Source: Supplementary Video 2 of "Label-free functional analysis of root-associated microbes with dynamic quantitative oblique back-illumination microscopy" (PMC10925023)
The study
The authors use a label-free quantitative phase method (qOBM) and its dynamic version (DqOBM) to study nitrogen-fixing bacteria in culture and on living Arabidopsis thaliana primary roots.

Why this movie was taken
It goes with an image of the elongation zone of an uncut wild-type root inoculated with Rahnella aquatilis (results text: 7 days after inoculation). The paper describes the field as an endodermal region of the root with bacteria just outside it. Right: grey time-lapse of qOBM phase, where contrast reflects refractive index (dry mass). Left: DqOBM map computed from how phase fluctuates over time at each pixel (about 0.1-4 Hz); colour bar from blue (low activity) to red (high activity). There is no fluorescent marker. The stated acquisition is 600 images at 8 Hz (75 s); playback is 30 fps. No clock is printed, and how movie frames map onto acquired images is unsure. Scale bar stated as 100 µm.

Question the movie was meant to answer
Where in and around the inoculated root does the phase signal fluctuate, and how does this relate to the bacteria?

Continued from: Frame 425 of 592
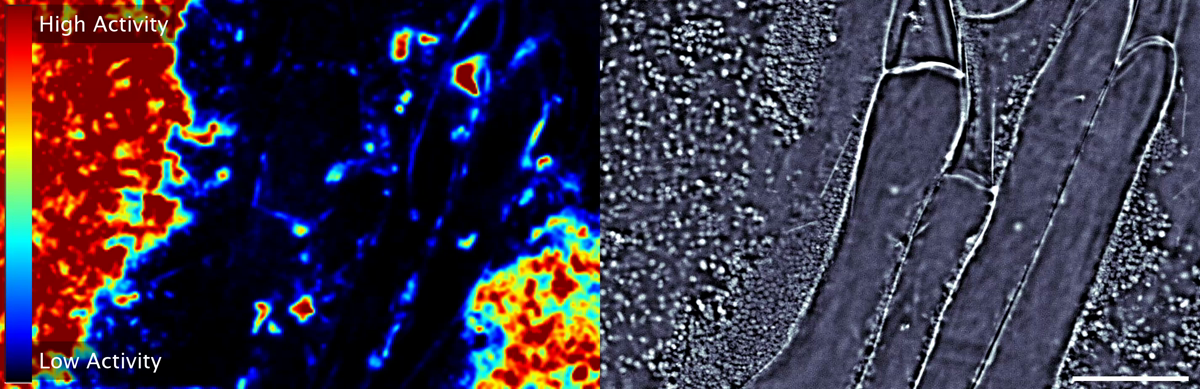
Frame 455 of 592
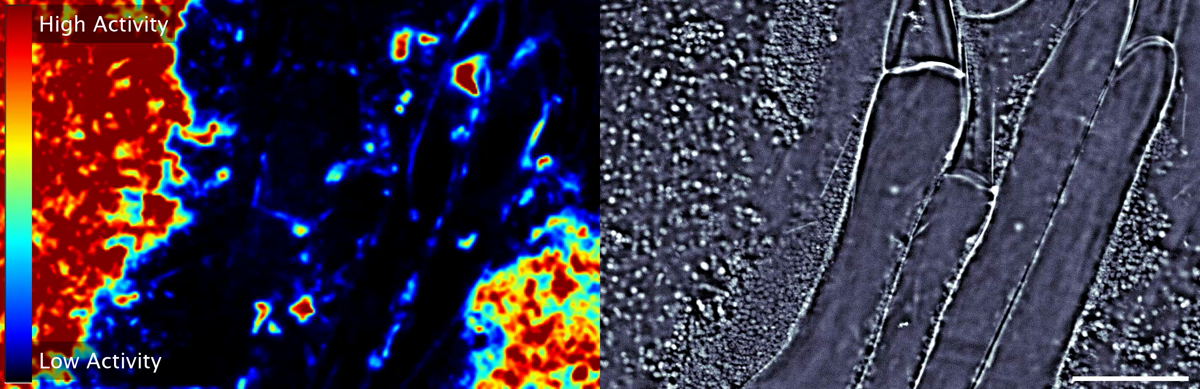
A mobile *Rahnella* group, probably the one I have been following, gathers twice at nearly the same spot. Loose rows draw into a bright bunch, open into more separate cells, pass through a ring and close again. Returning to a compact form without travelling still fits weak, reversible contacts shaken by thermal motion. Passing neighbours could rebuild a similar cluster by chance, but two returns to one place make that less likely.

Close to the clear strip, a small rosette of dim cells keeps its shape and place while brighter cells around it shift. The same zone thus holds both flexible and firmer groupings, probably differing in how many contacts each cell has.

Inside the root cell, what is left of the strand collapses to a bright bead, which crosses the vacuole's edge in a few seconds at most and reaches the side wall by the end, several bacterial widths from where it was. The cell has thus taken down a strand and carried its material to the wall layer. This is the clearest directed movement in the root so far and fits actin-dependent remodelling of a transvacuolar strand, though actin itself is unseen. Packed bacteria and root walls stay fixed.

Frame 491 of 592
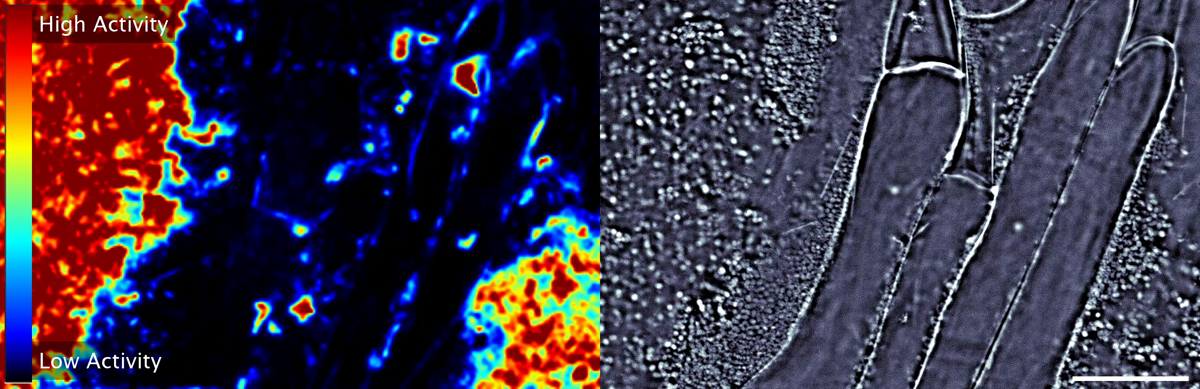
The persistent *Rahnella* group now loosens for longer than before. Its bright bunch lengthens, then separates into dim, spaced cells, and no comparable bunch has re-formed by the end. Weak contacts may be giving way, or the group may have sunk out of focus; neighbours now make its members hard to identify, so I would no longer assume it stays bound throughout.

The small, dim rosette nearer the clear strip behaves differently. It keeps its form and place while brighter cells briefly make an arc beside it and then rearrange. Its cells are probably held by more contacts, or anchored to something unseen. At the strip's edge, a pair changes shape and tilt almost in place, while the nearby short row and single cell stay put, consistent with tethering.

In the root cell, the strand does not return. The bead it left runs a little farther along the side wall and dims, and a faint, blurred body drifting near the strand's old place is a different object, probably above or below focus. The wall bulge farther along keeps sliding, and the particle in the narrow root cell shifts by about one bacterial width. Several pieces of cell content are therefore being moved while packed bacteria and root walls stay fixed.

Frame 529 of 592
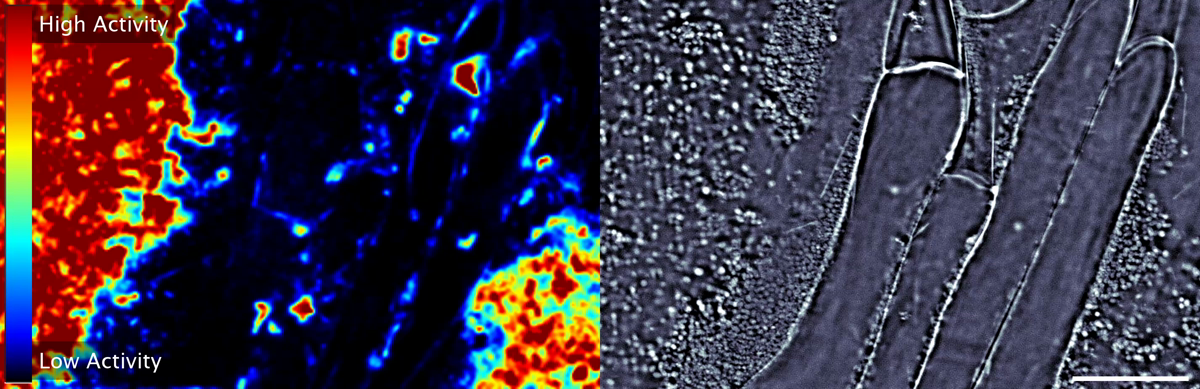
Unequal restraint among the loose *Rahnella* is now clearer than any single group's history. The small, dim rosette near the clear strip keeps its form and place, and the bright cell beside it changes from elongated to round early on, then holds one spot to the end. That cell was probably a rod tipping upright on a weak attachment, so the rosette may sit on something that also holds its neighbour, although no shared anchor is visible.

Deeper in the mobile zone, cells line up in a row beside a bright pair midway, but the row is gone by the end. That suggests chance encounter or local flow more than binding. I can no longer identify the group I followed earlier, so its final dispersal stays unproven.

In the strip, two cells now resolve near the position I had treated as a single cell. They keep roughly the same spacing, and both are dimmer at the end, which fits neighbouring tethered cells leaving focus. In the root, the cytoplasm-like bulge continues to slide along the shared side wall, and a short, thin thread shows beside that wall where the strand's material arrived. The short row, packed bacteria and root walls stay fixed.

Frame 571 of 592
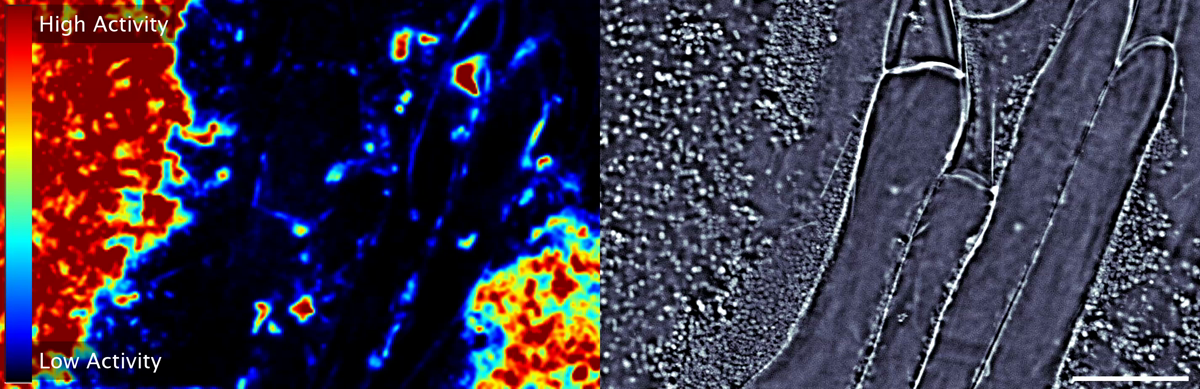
The *Rahnella* cells in the clear strip, which I had grouped as neighbouring tethered cells, now differ in restraint. One stays almost fixed, while the other dims, lengthens and shifts slightly away, widening the gap between them. The second is probably tilting on a longer or looser tether, or beginning to slip free, so a rigid link between the two is unlikely. Faint thin threads also show in the strip. They could be matrix or debris, and nothing shows that they hold the cells.

Deeper in the mobile zone, scattered cells draw into a short row and then a bright, irregular bunch by the end. Rising into focus could add to this, and I cannot link it to the earlier group. The small rosette and the bright cell beside it keep their places throughout.

In the narrow root-cell outline, the particle beside a mapped hotspot stays ring-like and shifts by less than one bacterial width, so here the source is mostly local turning. The bulge on the shared wall has meanwhile slid on, ending about five bacterial widths from where it had rested, which is directed transport. Packed bacteria and root walls stay fixed.

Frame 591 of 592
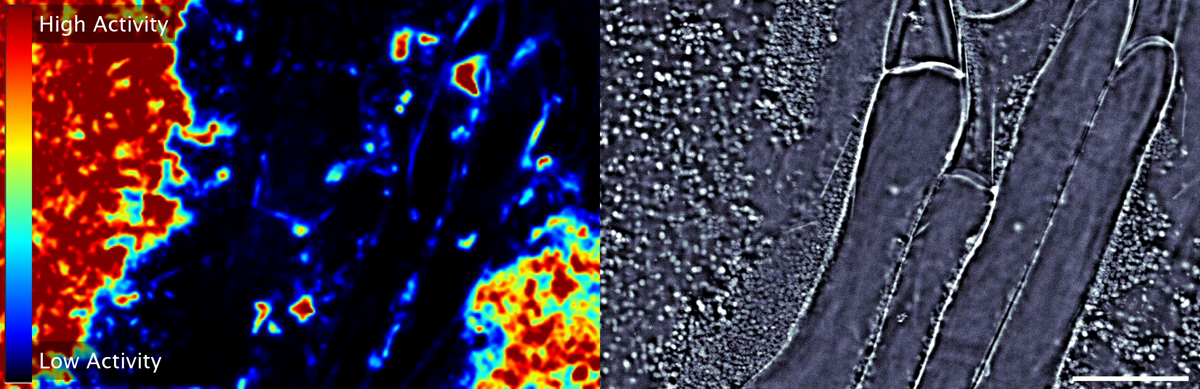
The *Rahnella* show almost no change here, and that stillness should not be read as the population stopping. Apart from a last slight shift in the first frame or two, even the loose cells, which rearranged in every earlier interval, keep the same positions, tilts and brightness. Living or dead, cells suspended in fluid would still jostle thermally, so a simultaneous halt is implausible; the movie holds its final image from about frame 573. The stillness of the small rosette and the cells in the clear strip therefore adds no evidence for tethering.

Up to that point every frame brought a new image, so the hold does not undo the earlier timing of one to a few seconds, although the link to the stated 8 Hz stays unconfirmed. The main contrast rests on the earlier intervals: loose bacteria fluctuate strongly, packed ones near the root are restrained, and the root's signal comes from walls, a travelling strand and small moving bodies. None of this separates slow swimming from jostling in every cell, or measures nitrogen fixation.

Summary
Two *Rahnella* populations lie beside Arabidopsis root cells whose outlines do not measurably grow. Closely packed cells keep their arrangement throughout on both flanks of the root, probably through adhesion or matrix. Farther out, loose cells rearrange in every interval from frame 33 to 571, about 4 to 71 s if each movie frame is one image, which is uncertain. Their movement is diffusive: squared displacement grows in proportion to time, direction is not kept, and the signal half-decays in about 10 frames. One group tightens, opens and turns almost in place from about frame 63 to 455, then loosens by frame 491 and becomes untraceable; weak contacts shaken by thermal motion explain this best. Fixed microcolonies sit within the loose zone, and single cells near the clear strip pivot or stay at one point, suggesting graded restraint. Inside the root, probable vacuoles stay quiet, but one refractive strand lets go of a side thread (about frames 46 to 63), travels along its cell, shortens and collapses into the side wall by frame 455. A bulge slides about five bacterial widths along a shared wall from about frame 325 to 571, and small particles turn and drift. The image is held from about frame 573. I give distances in bacterial widths because a 100 µm bar would space the packed cells almost 5 µm apart, larger than I would expect for this bacterium.

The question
The movie answers this largely, for location. The map, unchanged from frame 1 to 591, puts the strongest fluctuation over loose bacteria, with mixed high activity over the looser cells of the opposite flank. Packed bacteria are quiet on both sides, and the root signal is confined to wall-associated streaks and hotspots. Frames 33 to 571 link high activity to visible bacterial rearrangement; frames 63, 167, 293 and 455 show this well. Bacterial presence alone therefore does not produce high activity, and freedom to move matters. The strongest root hotspot overlies the travelling strand, and others overlie moving particles within cells or jostling cells in a gap between them. The movement looks thermal, but swimmers that cross more than about half a bacterial width per frame could be missed, and the movie cannot measure metabolism or nitrogen fixation. Without an uninoculated root at this scale, it cannot show that bacteria alter root activity.

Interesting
First, the root's strongest hotspot comes from a strand that is taken down and carried to the wall (frames 46 to 455). I am confident of the movement and fairly sure that it is a transvacuolar strand, which in Arabidopsis is highly mobile and linked to actin and myosin (PMC4411111). Tonoplast and actin markers, depth sectioning, and actin or myosin inhibitors would test this.

Second, the brightest bacterial activity may need no swimming at all. I am fairly sure that most loose cells diffuse, less sure that none swim. Killed and non-flagellated cells, imaged faster and in three dimensions, would separate propulsion from thermal motion, and adhesin mutants would test the binding within flexible clusters.

Third, restraint is patchy: a microcolony of more than a dozen cells and single cells by the clear strip stay fixed for most of the movie beside freely moving neighbours. Attachment to an unseen surface or matrix is likely, but the map's legend partly hides how the largest patch reads. Matrix staining and enzyme treatment would test it.

